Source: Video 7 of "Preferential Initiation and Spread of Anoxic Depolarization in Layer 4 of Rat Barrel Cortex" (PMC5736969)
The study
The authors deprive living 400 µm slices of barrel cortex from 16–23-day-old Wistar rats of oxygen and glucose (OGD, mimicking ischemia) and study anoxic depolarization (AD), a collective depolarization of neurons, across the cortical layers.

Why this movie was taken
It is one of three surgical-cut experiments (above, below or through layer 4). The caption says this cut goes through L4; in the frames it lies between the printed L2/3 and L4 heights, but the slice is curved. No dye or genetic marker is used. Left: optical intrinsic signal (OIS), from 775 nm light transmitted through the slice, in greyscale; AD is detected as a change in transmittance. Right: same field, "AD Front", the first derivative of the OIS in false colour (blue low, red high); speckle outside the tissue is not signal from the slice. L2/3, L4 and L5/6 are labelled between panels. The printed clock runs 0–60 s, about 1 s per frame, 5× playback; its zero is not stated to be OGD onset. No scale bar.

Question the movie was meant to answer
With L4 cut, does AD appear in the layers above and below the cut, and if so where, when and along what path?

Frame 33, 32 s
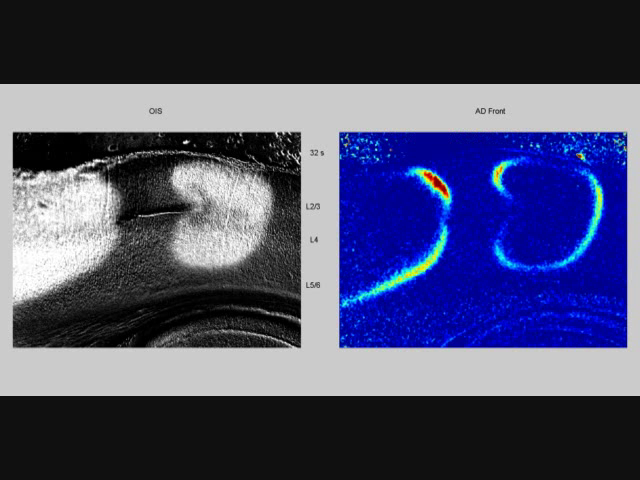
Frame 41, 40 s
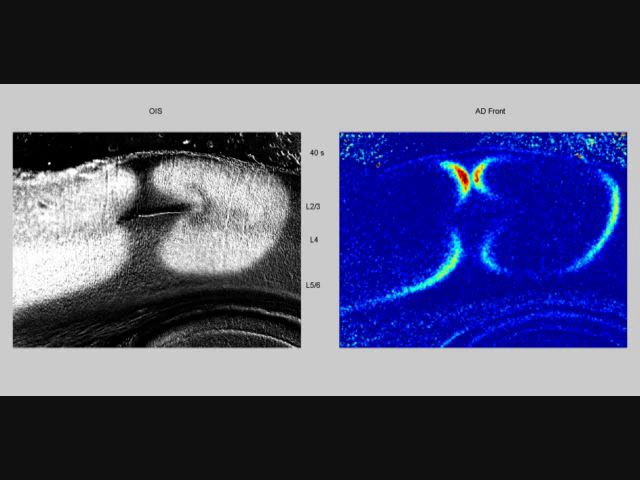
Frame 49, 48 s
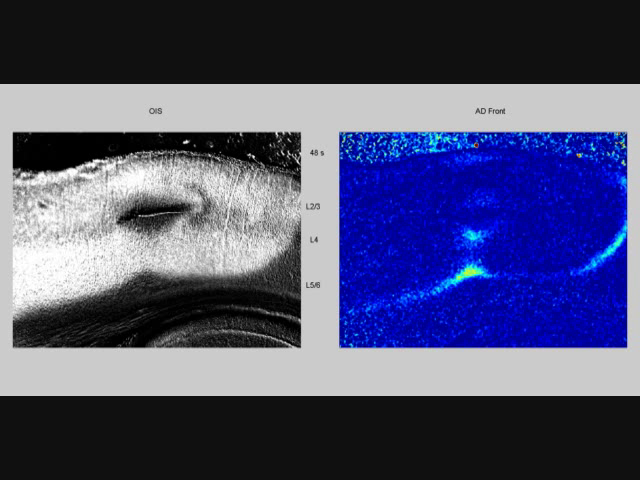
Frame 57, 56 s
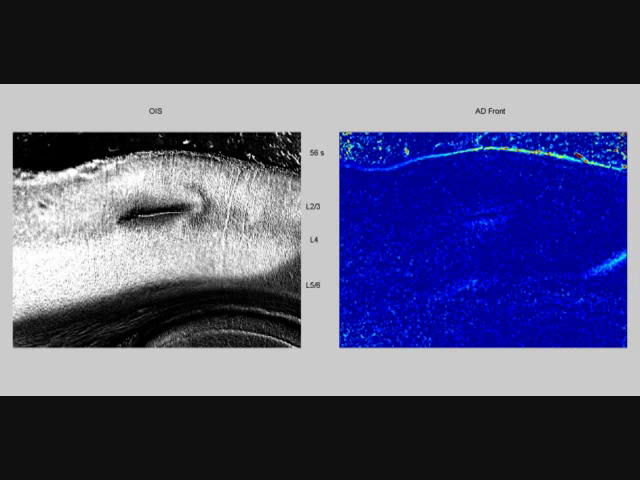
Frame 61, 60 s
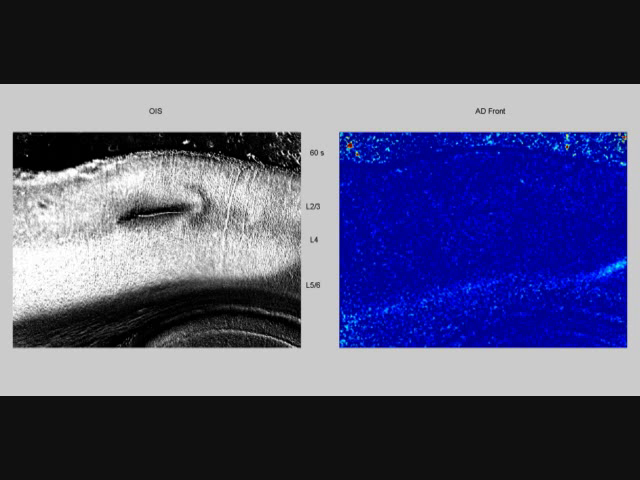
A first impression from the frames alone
Post-AD dimming follows a laminar boundary, not the time since the front passed. Frames: behind the first wave a fairly sharp step separates dimming superficial and mid-depth cortex from deep cortex that stays bright, though both were invaded at similar times near this step. By the end a comparable step lies under the slit and in the second wave's territory. Established: swelling raises transmission and dendritic beading can lower it. Inference: layers differ in which process dominates. The step may be the L4/L5 border, which would put the slit inside the dimming zone.

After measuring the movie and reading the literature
Deep cortex dims later in this slice
In this oxygen-starved brain slice, and in two of five others checked, the upper and middle cortical layers lose brightness within about half a minute after the depolarization wave passes while the deep layers mostly hold theirs, a difference the source paper already plots for one example slice.

The cause cannot be tested here: there is no barrel stain and no view of dendrites. As a general rule the finding also fails: 3 of 6 slices show it (this movie, Videos 5 and 6) and 3 do not (Videos 1, 3, 4).

When anoxic depolarization (AD) invades cortex, cells swell and the tissue transmits more light; later transmittance falls, which the authors attribute to dendritic beading. The first reader saw upper and middle cortex dim behind the front while deep cortex stayed bright.

I aligned every pixel to its own AD time. The difference survives. Much of the superficial and mid-depth cortex loses about 15-25 counts over the next half minute, while pixels just below the step hold or rise. The left deep zone is partly clipped, so the better test is the right wave: among pixels that peaked at 210-220, those above the step lost 15.5 counts by 28 s and those below lost 2.4. Time since the front and saturation do not explain this.

The step lies near mid-row, so I tested for a camera seam. It bends with the slice, apart from the last strip at the right, and uncut movies show no matching step. It has the shape of the lower L4 line in Fig 4C but lies 0 to about 16 rows deeper than my hand reading of it. L4/L5 or upper L5 is an inference. Fig 4C draws the slit inside L4, so it is in the dimming zone as proposed.

Measurements against: on the left most of the visible edge predates AD (10-18 counts; decay adds about 5-10). The deepest right-wave rows dim slightly and some superficial pixels brighten. In Video 5, L5/6 dims eventually (-4.7% of the jump at 120 s, versus -17.1% in L4), so deep cortex there is slower, not exempt. In Videos 1, 3 and 4, L4 and L5/6 are alike or L4 gains more. Focus drift was not measured.

The source paper already plots this. In Fig 1C,D, L2/3 and L4 begin falling within tens of seconds while L5/6 peaks later and falls slowly; Fig 1F shows the same at 20 min. The text I read gives swelling then beading but does not compare layers. Other opened papers give mechanism or preparation.

Seen: different post-AD time courses by depth in this slice. Inferred: the L4/L5 border. Untested: mechanism. What is left as new is only the position of a possible edge beside an L4 cut, so interest is low.

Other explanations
1. Saturation hides an equal deep loss. For: left deep zone partly clipped. Against: matched, unsaturated right-wave pixels still differ. About 7% as the full explanation.
2. Time since the front. For: deep pixels are invaded later. Against: the difference survives alignment to each pixel's AD time. About 2%.
3. Camera seam or display effect. For: step near mid-row here and in Video 6. Against: it bends, and the mid-row step has the opposite sign or is near zero in Videos 1, 3, 4; white-matter reference moves only 28.6 to 32.1. About 4%.
4. Static layer contrast read as dimming. For: 10-18 count step on the left before AD. Against: cannot give different time courses after AD. Explains most of the visible left edge, not the kinetics.
5. Later tissue movement or focus shift, published for this preparation. Not excluded as a contributor; not measured here.

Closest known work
Nearest: PMC5736969 (the source, opened). Same: Fig 1C,D,F give L2/3 and L4 falling faster than L5/6 after AD. Differs: one uncut example slice and ROI averages; the movie adds only where the change lies beside an L4 cut.
PMC7643106 (opened by keyword): same model; L4 neurons survive less well than supragranular ones; no layered OIS decay in the passages.
PMC6305551 (opened by keyword): transparency and edema time course, same preparation; no layered decay in the passages.
PMC3137632 (opened by keyword): transmittance rises with swelling and falls with beading; mechanism, not layers.
PMC10034194 (opened by keyword): OIS beside L4 neurons; no layered decay in the passages.

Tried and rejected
Sensor seam (step test in six movies): not supported. Saturation as the whole cause (brightness matching): rejected. Time since front: rejected. A rule for all slices: rejected, 3 of 6 slices including this one. Not run: edge width, focus/drift, barrel registration, dendrite imaging (the last two are impossible from these files).

